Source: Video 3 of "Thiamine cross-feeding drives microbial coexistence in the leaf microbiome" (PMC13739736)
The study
The authors survey the microbes of wild Arabidopsis thaliana leaves, then use sterile plants, genetics and microscopy to test how a basidiomycete yeast, Dioszegia hungarica, and an obligate oomycete parasite, Albugo laibachii, affect each other.

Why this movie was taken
It is one of six videos made to look at the two organisms together in water, without a plant. Yeast cells (strain EY, unmodified) from a fresh agar plate were streaked on a glass slide, and hatched A. laibachii zoospores in water were dropped on top; tape under the cover slip left room for swimming. The caption lists one zoospore and three yeast cells. Nothing is labelled in the image; the three larger elongated bodies are presumably the yeast and the small body the zoospore, but this is unsure. Single panel, light microscopy, greyscale, no fluorescent marker. Frames are 0.167 s apart, played 10 times faster at 60 frames per second (stated for Videos 1 and 2, same conditions); the file contains many repeated frames. No printed clock. Scale bar 5 µm.

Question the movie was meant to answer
How does a zoospore move when yeast cells are nearby, and does its movement bear any relation to where they are?

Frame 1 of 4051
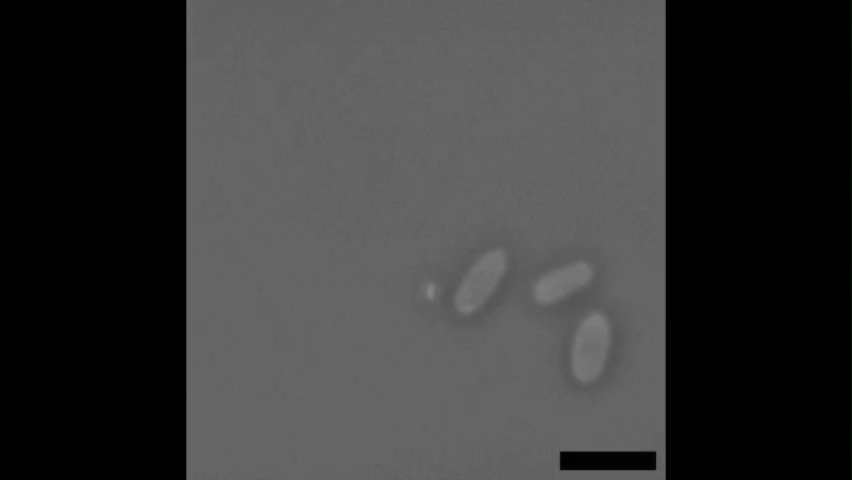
Two leaf inhabitants share a thin film of water here, with no plant present. *Dioszegia hungarica* is a walled basidiomycete yeast that grows by budding and has no swimming organ, so any displacement of its cells should come from flow, Brownian jostling or contact. *Albugo laibachii* spreads through zoospores, wall-less cells that in oomycetes generally swim with two flagella, steer by chemical and surface cues, then shed or withdraw the flagella and encyst before infecting. Without leaf signals, the experiment asks whether a zoospore's path bears any relation to where the yeast lies, whether by attraction, avoidance, trapping or chance encounter.

At the start, three presumed yeast cells lie close together but separate, each a smooth rod-like oval about 3.5–4 µm long, with no obvious bud. The presumed zoospore sits just over 1 µm from the nearest one, on the outer side of the group. Its bright core is only about 1 µm long, small for an oomycete zoospore, which usually measures several micrometres, so it may be partly out of focus, or could even be a bacterium or particle. No flagella are resolved, and one frame cannot show whether it is swimming; its closeness to the yeast is only a starting position, not evidence of attraction.

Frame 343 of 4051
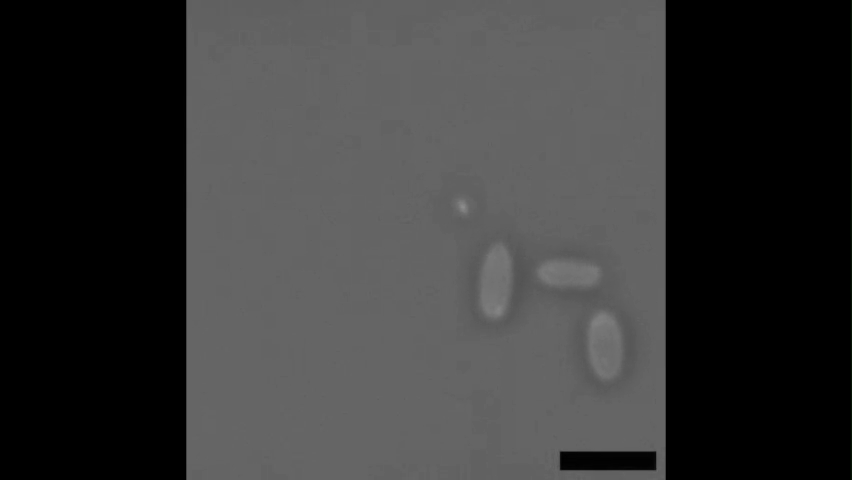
The presumed zoospore skirts the nearest yeast without attaching. It moves along the cell's flank, comes within about 1 µm midway, then passes beyond one pole to sit roughly 2 µm away. Its net displacement is only about 4–5 µm. Even allowing for repeated frames, that is far slower than flagellated oomycete zoospores generally swim, often tens of micrometres per second or more. A micrometre-sized body could cover this distance by Brownian motion alone, so active swimming is not shown; a weakly motile or encysted cell remains possible.

The yeast cells also jostle and turn by up to about 30°, and the middle one briefly looks shorter, probably tipping out of the focal plane. This suggests they are suspended rather than stuck to the glass, and thermal motion could explain it. All three shift slightly the same way, hinting at weak drift, but none follows the small body's larger move, which runs nearly along the flank of the closest cell and across the direction of that shared shift. One close pass followed by separation supports neither attraction nor avoidance yet.

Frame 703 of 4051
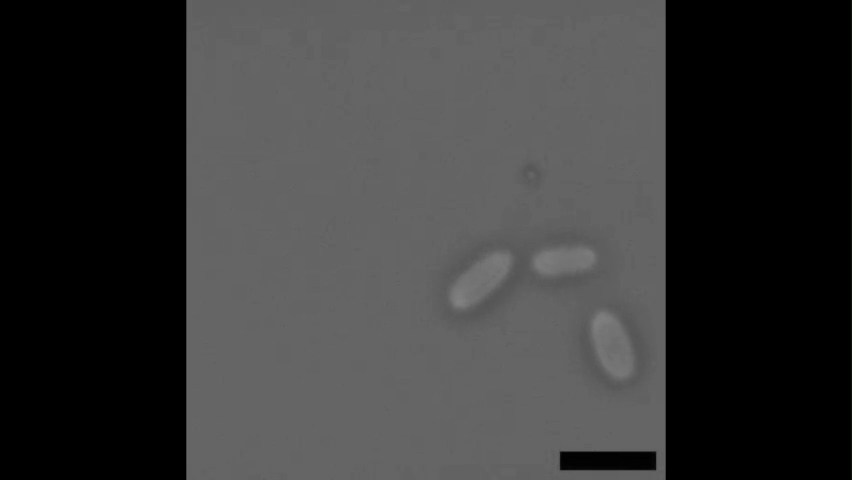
The small body lingers near one pole of the nearest yeast, then wanders off without attaching. For about two-thirds of the interval it shifts back and forth by a micrometre or so, reaching roughly 1 µm from the wall. It then crosses above the gap between two yeast cells and ends nearly 4 µm from the group. Its bright core blurs, sharpens and finally becomes a faint spot with a dark rim, so it probably also moves through the depth of the water film. This unsteady path, with no sustained run, fits Brownian motion better than flagellar swimming, though weak motility is not excluded.

The nearest yeast turns by about 40°, mostly as the small body departs, while the farthest turns less and in the opposite sense. Thermal rotation of suspended cells could produce this without any push from the small body. A second close approach without capture gives no clear sign of adhesion, while one departure cannot establish avoidance.

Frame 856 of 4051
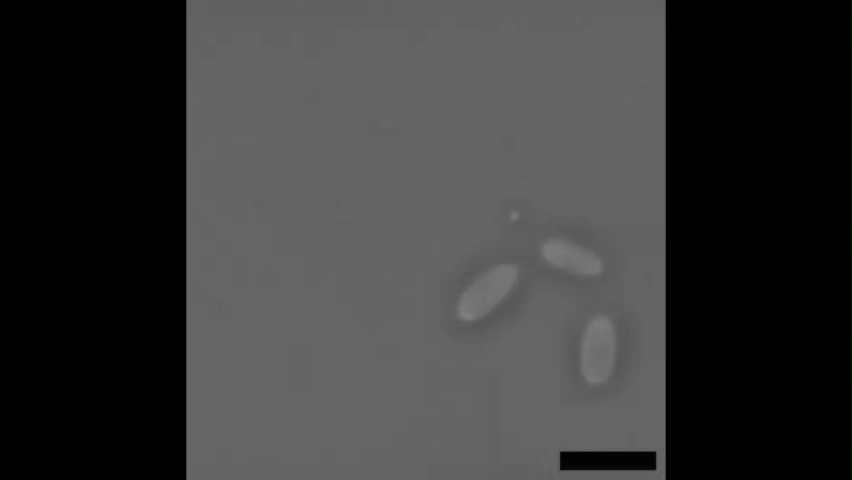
The small body drifts back toward the yeast, so its earlier departure was not the start of a sustained escape. It first steps slightly farther from the nearest cell, then moves back across the gap between two cells and inward in uneven steps with a brief reversal, ending roughly 2 µm from the nearest wall. It passes in and out of focus before sharpening to a bright spot, so it is probably also changing depth in the water film. A net shift of only about 2.6 µm, with turns and no sustained run, still suits Brownian wandering. One return cannot show attraction either, and it makes no contact.

The middle yeast turns about 30° once it starts to swing, beginning while the small body is still about 3 µm or more away. One outer cell turns nearly 30° the same way, while the other swings back and forth with little net change. Thermal rotation, perhaps with slight flow, could explain this without contact from the small body.

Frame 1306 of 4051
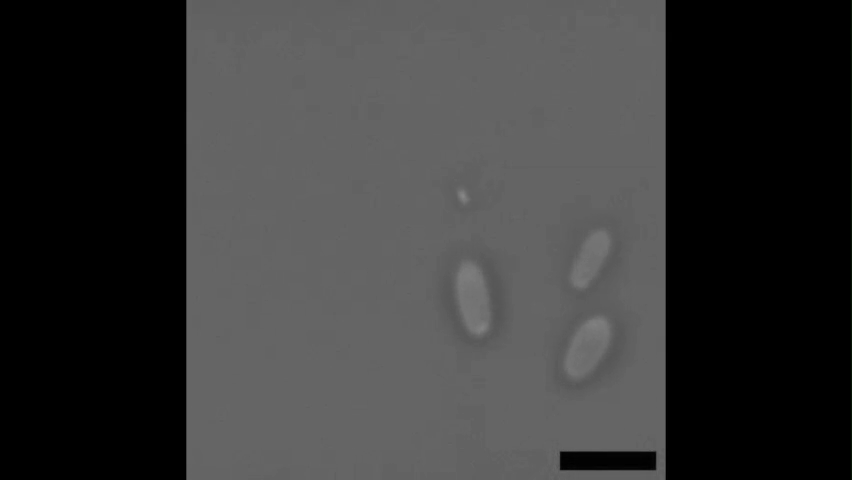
The small body comes near a yeast for a third time and leaves again without attaching, so its path still shows no lasting tie to the yeast. It moves sideways around one cell's pole, reaches about 1.5 µm from the wall, retreats, wavers and ends just over 3 µm away. If the tenfold playback holds, its roughly 3 µm net shift takes about 75 s, well within reach of Brownian motion for a micrometre-sized body. It now looks like a short rod about 1 µm long and half as wide, which strengthens the suspicion of a bacterium or particle rather than a zoospore, though focus could alter its outline.

The yeasts turn far more than they travel. The middle cell swings by nearly 100°, while the cell approached turns some 55° the opposite way, in two bursts; a bright spot, possibly a granule, keeps to one of its poles. Opposite senses argue against a shared rotating flow and favour independent thermal rotation. Their gap widens mainly because they reorient.

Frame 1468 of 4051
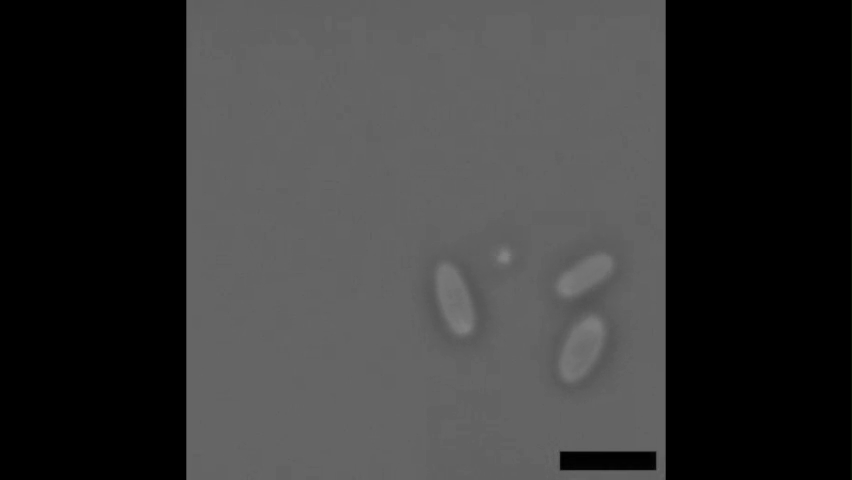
The small body wanders back inward and enters the opening between the yeast with the bright pole and the other two, so its last departure was again temporary. It travels just under 4 µm in about 27 s (if the tenfold playback holds) in uneven steps with two sideways reversals. It passes within about 2 µm of the pole of the yeast it neared before, then ends some 2.5 µm from that cell's flank, touching none. Free diffusion could carry a micrometre-sized body at least this far, so neither swimming nor attraction is needed. It switches between a short rod and a blurred round spot, probably by tumbling and changing depth.

The smaller-looking yeast turns about 30°, mostly late, and drifts toward its partner. The yeast nearest the small body tilts and partly swings back, shifting almost 1 µm outward. Such independent motion fits thermal jostling; the outward shift alone does not show that the small body pushed it.

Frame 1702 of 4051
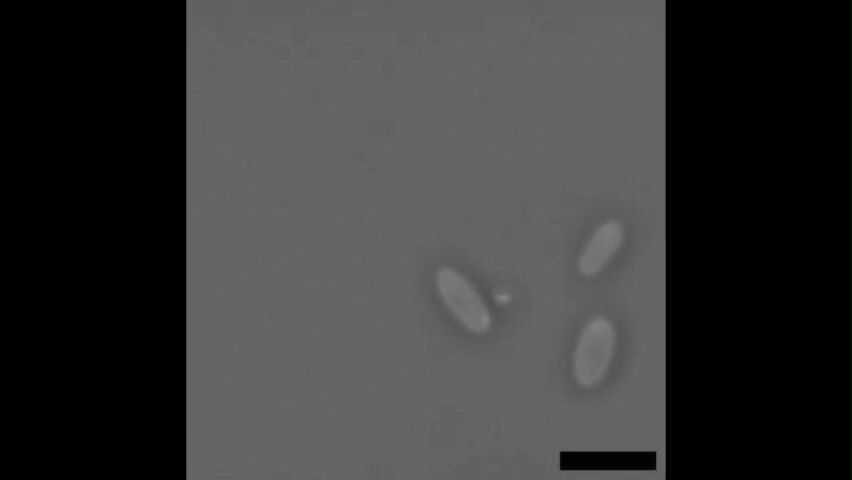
The small body comes close again to the yeast with the bright pole, about as near as on its first passes, but nothing yet shows attachment. For about two-thirds of the interval it wanders in the open water, its centre some 2.5–3 µm from that cell. It then shifts some 2.4 µm past the bright pole in about 6.5 s (if the tenfold playback holds), reaching a point less than 3 µm from the third yeast, and doubles back to the flank, its visible edge about 0.5 µm from the wall. Even the fast step is within reach of free diffusion, and the reversal argues against a sustained swimming run. Staying at the wall for longer would be needed to suggest adhesion.

The approached yeast turns about 20–25°, mostly while the body is still well over 1 µm away, so direct contact did not cause it. The smaller yeast swings about 60° one way, then roughly half back, and separates by another micrometre or so from its partner. Those two cells are therefore not firmly joined, and all three still behave like independently jostled, suspended cells.

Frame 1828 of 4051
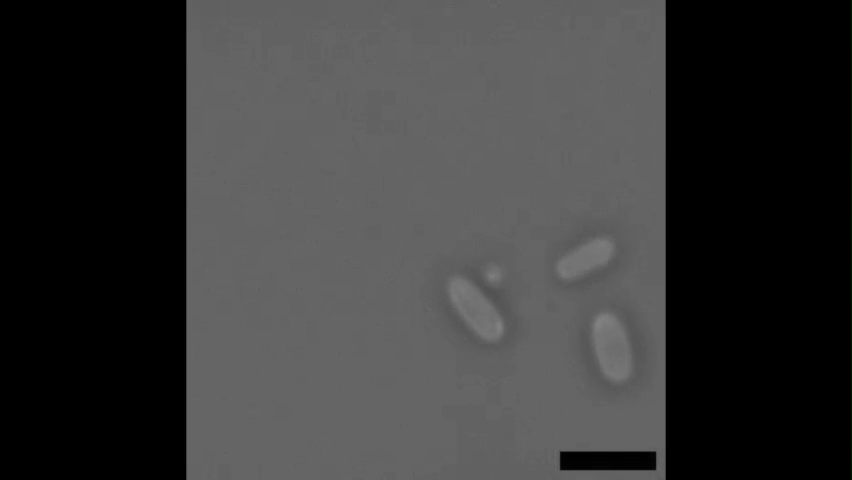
The small body lingers beside the yeast with the bright pole but does not behave as if attached. Over about 21 s (if the tenfold playback holds) it slips roughly 2 µm along the flank, away from that pole. It drifts off until its centre is about 2 µm from the wall, then returns to just over 1 µm. Body and yeast often step in different directions, including opposite ways in the final approach, so a tight tether is unlikely. The body's mean square step is under half its earlier value, as closeness to a surface or a weak hold would give, but a random walk of this length commonly includes a stretch this quiet. The body alternates between a blurred spot and a sharper rod, as expected from tumbling and depth changes near a surface, and no step requires swimming.

The smaller yeast turns about 30°, mostly late, and drifts inward by about 1 µm, while the other outer cell turns some 30° the opposite way without being touched. The two inner neighbours now lie over 1 µm closer, but such small wandering shifts need no attraction between cells.

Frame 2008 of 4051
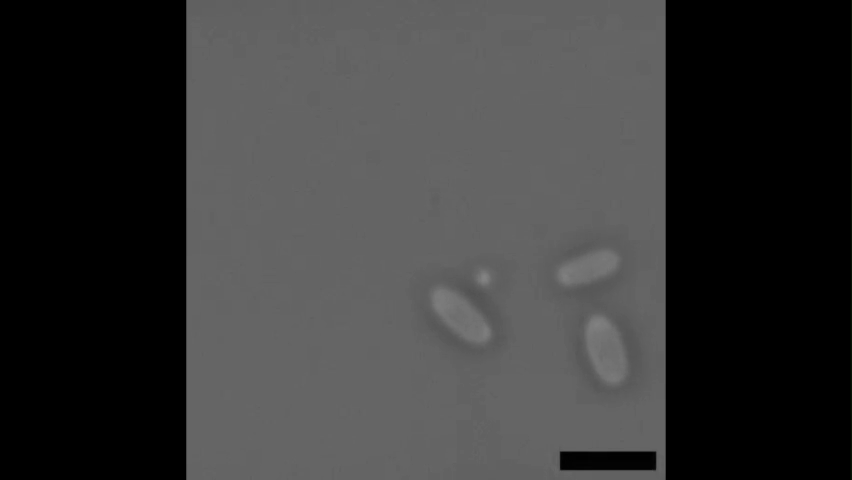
The small body stays beside the yeast with the bright pole without settling on it. Over about 30 s (if the tenfold playback holds) it ends only about 0.6 µm from where it began, its centre wandering between roughly 1 and 2 µm from the wall. Its uneven steps, mostly under 1 µm per 5 s, show no swimming run. They are smaller than free diffusion would give a micrometre-sized body at that assumed timing, but so were its steps in open water and so are the movements of the yeasts. The shortfall is therefore not specific to this visit, and drag near the glass plus an overestimated clock explains it more simply than a hold by the yeast, which is not excluded.

The body and that yeast first separate, then shift the same way late on, but by different amounts and still well apart, so this does not show a tether. The smaller yeast meanwhile moves the opposite way, so uniform flow cannot explain everything. It swings about 20° and back past its start, and the gap between these two yeasts widens by nearly 1 µm, undoing much of their earlier approach.

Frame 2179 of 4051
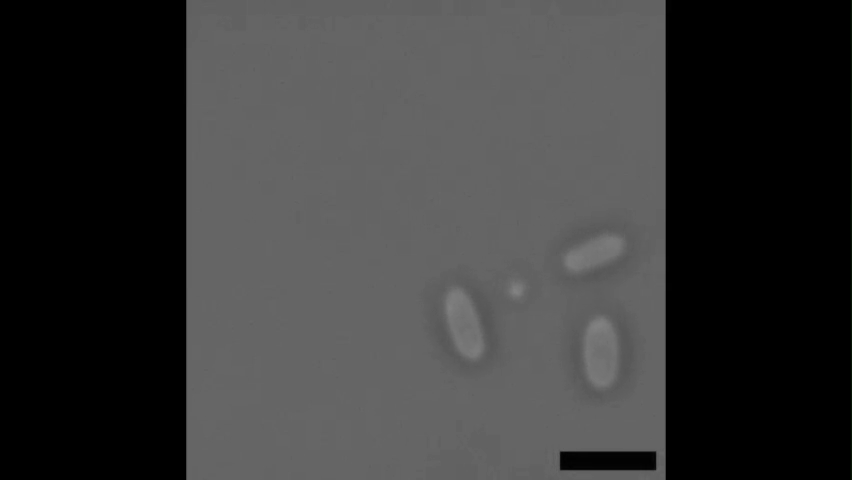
The small body leaves the flank of the yeast with the bright pole, so its long stay there was not lasting attachment, and the weak interaction considered earlier now has less support. Over about 28 s (if the tenfold playback holds) it moves just under 2 µm into the open water between the yeasts. Midway it is about 3 µm from the cell it left and nearer the smaller yeast, roughly 2.2 µm from that wall. It then turns partly back and ends about 2.5 µm from the one and nearly 3 µm from the other. Steps of 1 µm or less with a clear reversal suit diffusion near a surface rather than swimming. A brief rod outline blurs back to a round spot, probably by tumbling.

The yeast it left turns about 30° in two bursts, with the body already well away during most of the turn. One outer cell turns some 15° the same way, mostly late, while the smaller cell only rocks. In the last few seconds the body moves opposite to its two nearest yeasts, which argues against shared flow carrying all of them.

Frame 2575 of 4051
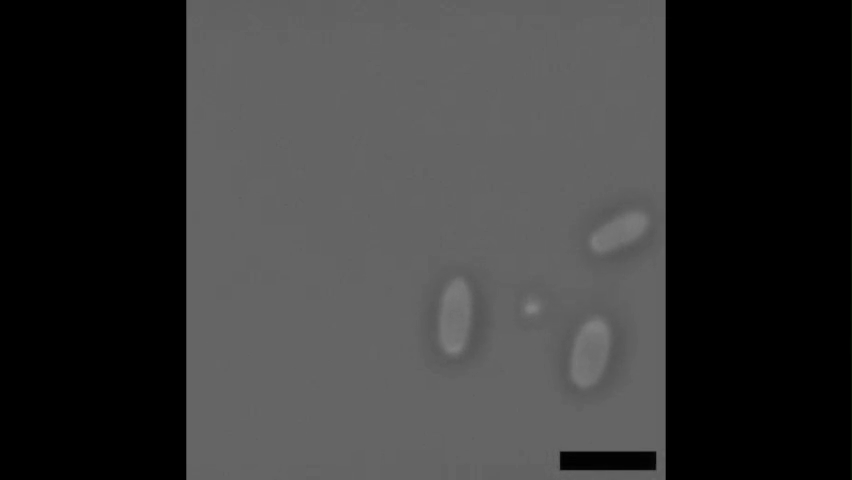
The small body first passes within about 2 µm of the smaller yeast, then makes another brief return to the yeast with the bright pole and wanders toward the third yeast, so it still shows no lasting preference for one cell. It comes within about 1.2 µm of the bright-poled cell's wall over a third of the way through, then backs off and crosses the open water in uneven steps of about 1 µm or less. It ends near the middle of the group, roughly 3 µm from either flanking yeast.

After the close pass, body and yeast shift the same way by roughly half a micrometre, perhaps coupled through the water or by chance, but they soon separate, which argues against a tether. The smaller yeast moves nearly 2 µm outward with no contact, as thermal motion or weak local flow would allow.

A net shift of only 1.2 µm is no sign of holding, since a random path often ends near its start. The individual steps are more telling: at the nominal timing they imply diffusion more than ten times slower than for a free micrometre-sized sphere. Wall drag alone probably cannot explain this, so repeated frames probably make the stated times overestimates.

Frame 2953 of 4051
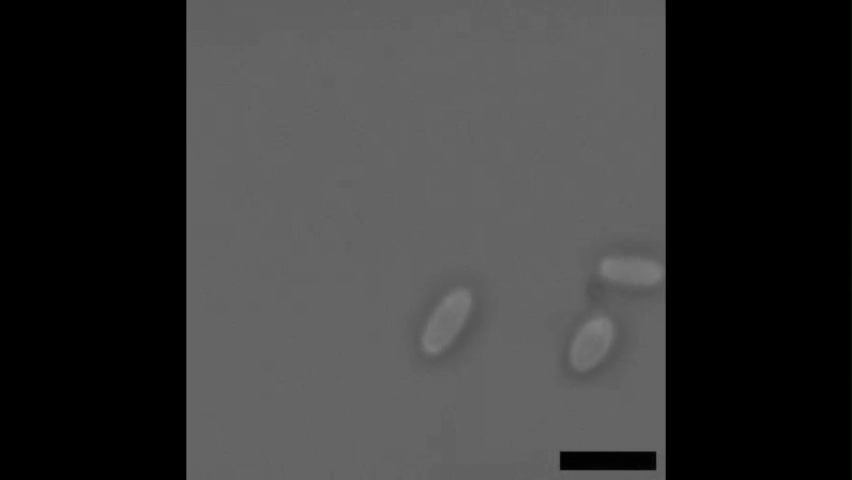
The small body wanders to a different yeast, the smaller, narrow one that began in the middle, and makes its closest approach so far, so its encounters are not tied to one cell. Over a nominal 63 s it moves toward that cell's pole in uneven steps of about 1.5 µm or less, briefly backs off, then comes to within roughly 0.3 µm of the wall, perhaps touching. It stays beside the pole for a nominal 10 s, working round from the tip to the side that faces the neighbouring yeast. It is last seen as a faint dark smudge between these two cells, so it has probably left the focal plane, as it seemed to do earlier, and neither lasting attachment nor escape can be judged.

The narrow yeast helps bring about the meeting: it shifts about 2 µm inward, mostly before the close approach, and turns by about 30°. Its neighbour also turns, then looks shorter, as if tipping. These uncoordinated movements still suit thermal jostling, possibly with weak local flow, and require neither attraction nor swimming.

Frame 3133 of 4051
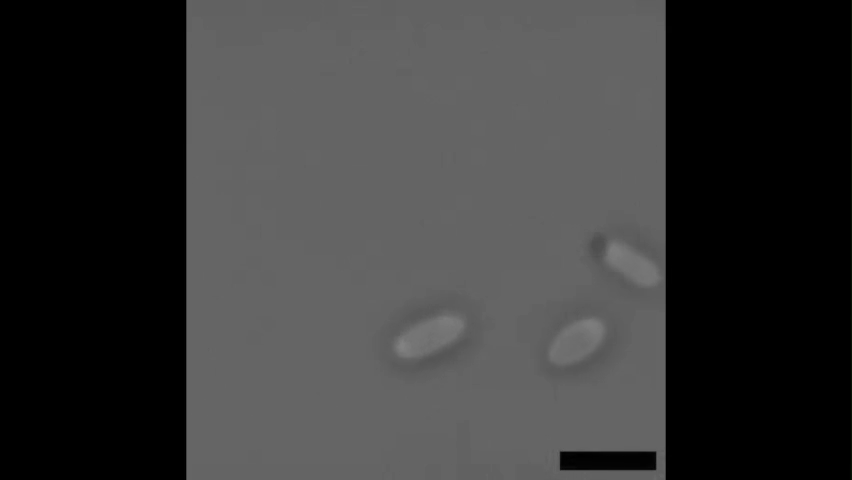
The small body stays near the focal region and soon meets the same narrow yeast again, now at its pole. It first drops into the gap and passes within roughly 1 µm of the neighbouring yeast. It then returns toward the narrow cell in small, uneven steps, about 2 µm net in a nominal 30 s. Midway through the late encounter its dark outline lies across the pole rather than beside it, so body and yeast are probably at different depths, the one passing over or under the other; at other moments the outlines merely meet. True contact is possible but not shown.

In the last few seconds, body and pole shift the same way by roughly 1 µm. This is the best hint of coupling so far, through brief adhesion or shared water movement, though chance is possible. The yeast had already begun turning that way before the meeting, so the body did not start it.

All three yeasts end turned about 20–35° in the same sense, and two shift about 1 µm similarly. Weak local flow is therefore plausible here alongside thermal jostling; swimming is still not needed.

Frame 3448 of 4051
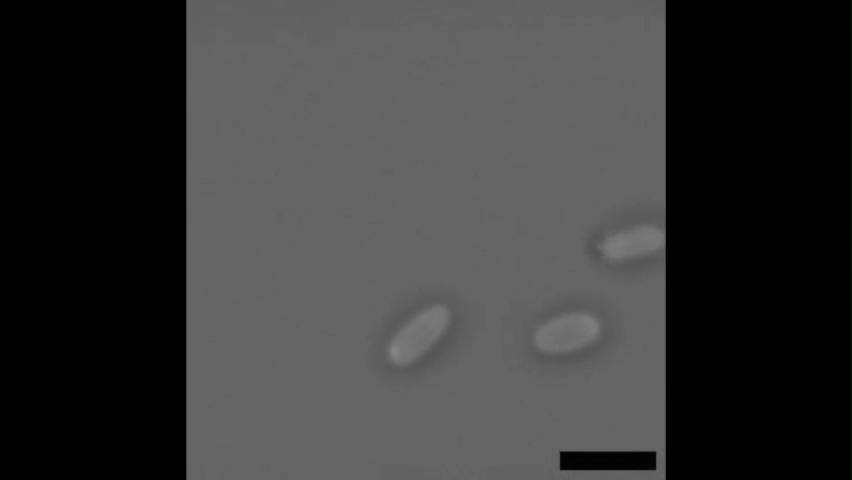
The small body leaves the narrow yeast and then meets it again, so the contact suspected earlier did not hold. Within a nominal 9 s it is clear of the pole, and it later lies over 3 µm away. It drifts back, and late on its dark outline crosses that pole: it overlaps one flank, is lost against the cell for a moment, then shows at the tip and slightly on the other side. A body that overlaps the cell's outline and stays defocused is probably above or below it, so this may be a pass over or under the pole rather than a hold on the wall. Rigid attachment should have kept it at one place; sliding, rolling or a loose, brief hold remain possible.

The yeast helps both to separate and reunite them, moving outward and later back in. Diffusing particles often re-encounter a neighbour they have just left, so this repeat visit does not require attraction.

That yeast swings back and forth, ending about 45° round; the bright-poled cell ends turned in the same sense, but the third, broader cell in the opposite sense. This weakens the shared-flow explanation and fits independent thermal turning.

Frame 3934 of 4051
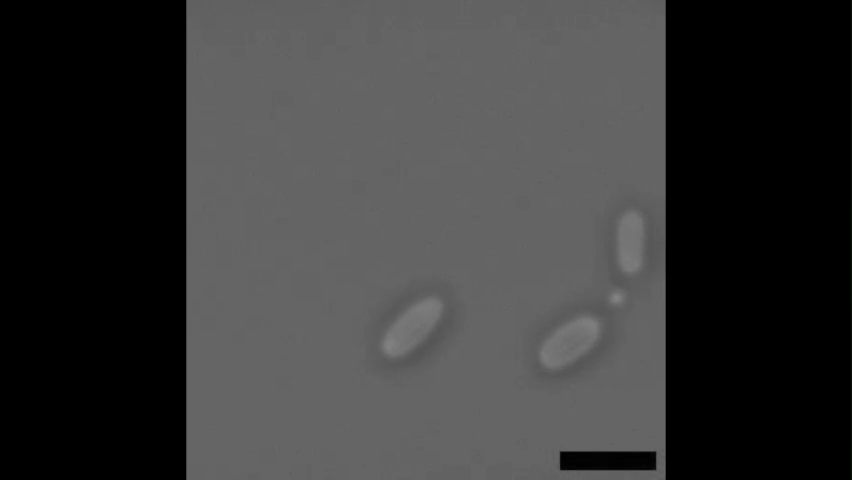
The small body leaves the narrow yeast's pole, visits the broad third cell, meets the narrow pole again and separates once more, so even repeated contact produces no lasting attachment. A bright spot reappears about 1.5 µm from that pole, supporting the earlier reading that the dark spot at the tip was the body. It crosses to the flank of the broad cell, where its centre comes about 1.6 µm from the wall, closer to this cell than to the narrow one, then returns. About two-thirds through, its outline meets the narrow pole, now with both in focus, so they are at about the same depth and contact is more plausible. The yeast swings toward it then, so both help bring about the encounter, but they soon part.

The body ends between the facing poles of the two yeasts, its centre roughly 1.5 µm from each wall. Its net shift is just under 3 µm in a nominal 81 s, with reversals, so chance re-encounter by diffusion suffices without swimming or attraction; a weak, short-lived hold remains possible.

The narrow yeast ends turned about 75°, after swinging partly back, and the broad one turns about 20° late. The bright-poled cell rocks without net change and keeps its bright pole throughout, as a fixed structure of that cell would.

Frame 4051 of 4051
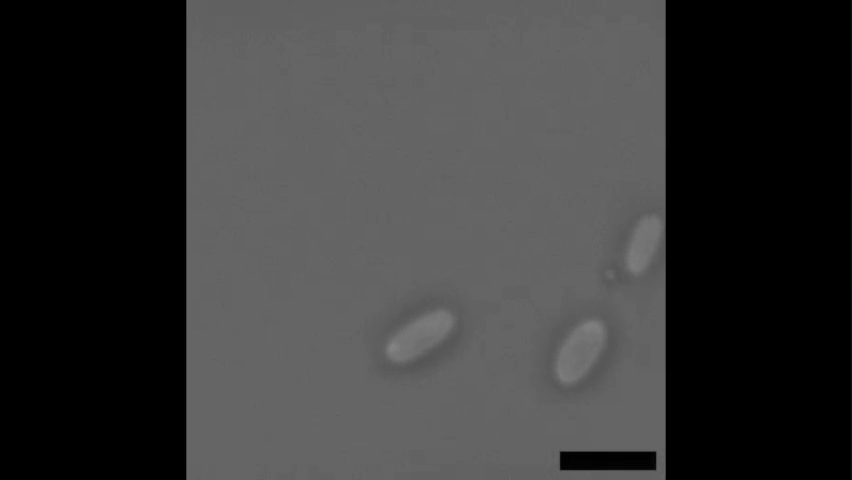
The small body meets the narrow yeast's pole yet again and slips away, so the movie ends without lasting capture. In a nominal 20 s it edges closer, reaches within roughly 0.5 µm of the wall about two-thirds through, perhaps touching, then backs off about 1 µm. It finally moves beside the flank, about 1 µm off, fading as it probably leaves focus.

The narrow yeast and the broad third cell turn about 20–25° in opposite senses, as independent thermal jostling would give. All three yeasts shift roughly 0.7 µm in similar directions, possibly by weak drift, while the body ends displaced differently. The bright-poled cell still shows its spot at the same pole.

Across the movie, the body's mean square displacement grows in proportion to time, its steps are no smaller near a yeast than away from one, and from a distance it shows no average drift toward the nearest cell. That is how a freely diffusing particle behaves. It stays within about 4 µm of a yeast at every noted time, but a random walker starting in the same place can do so too. One path without a yeast-free comparison cannot rule out a weak association, and the body's zoospore identity remains unproven.

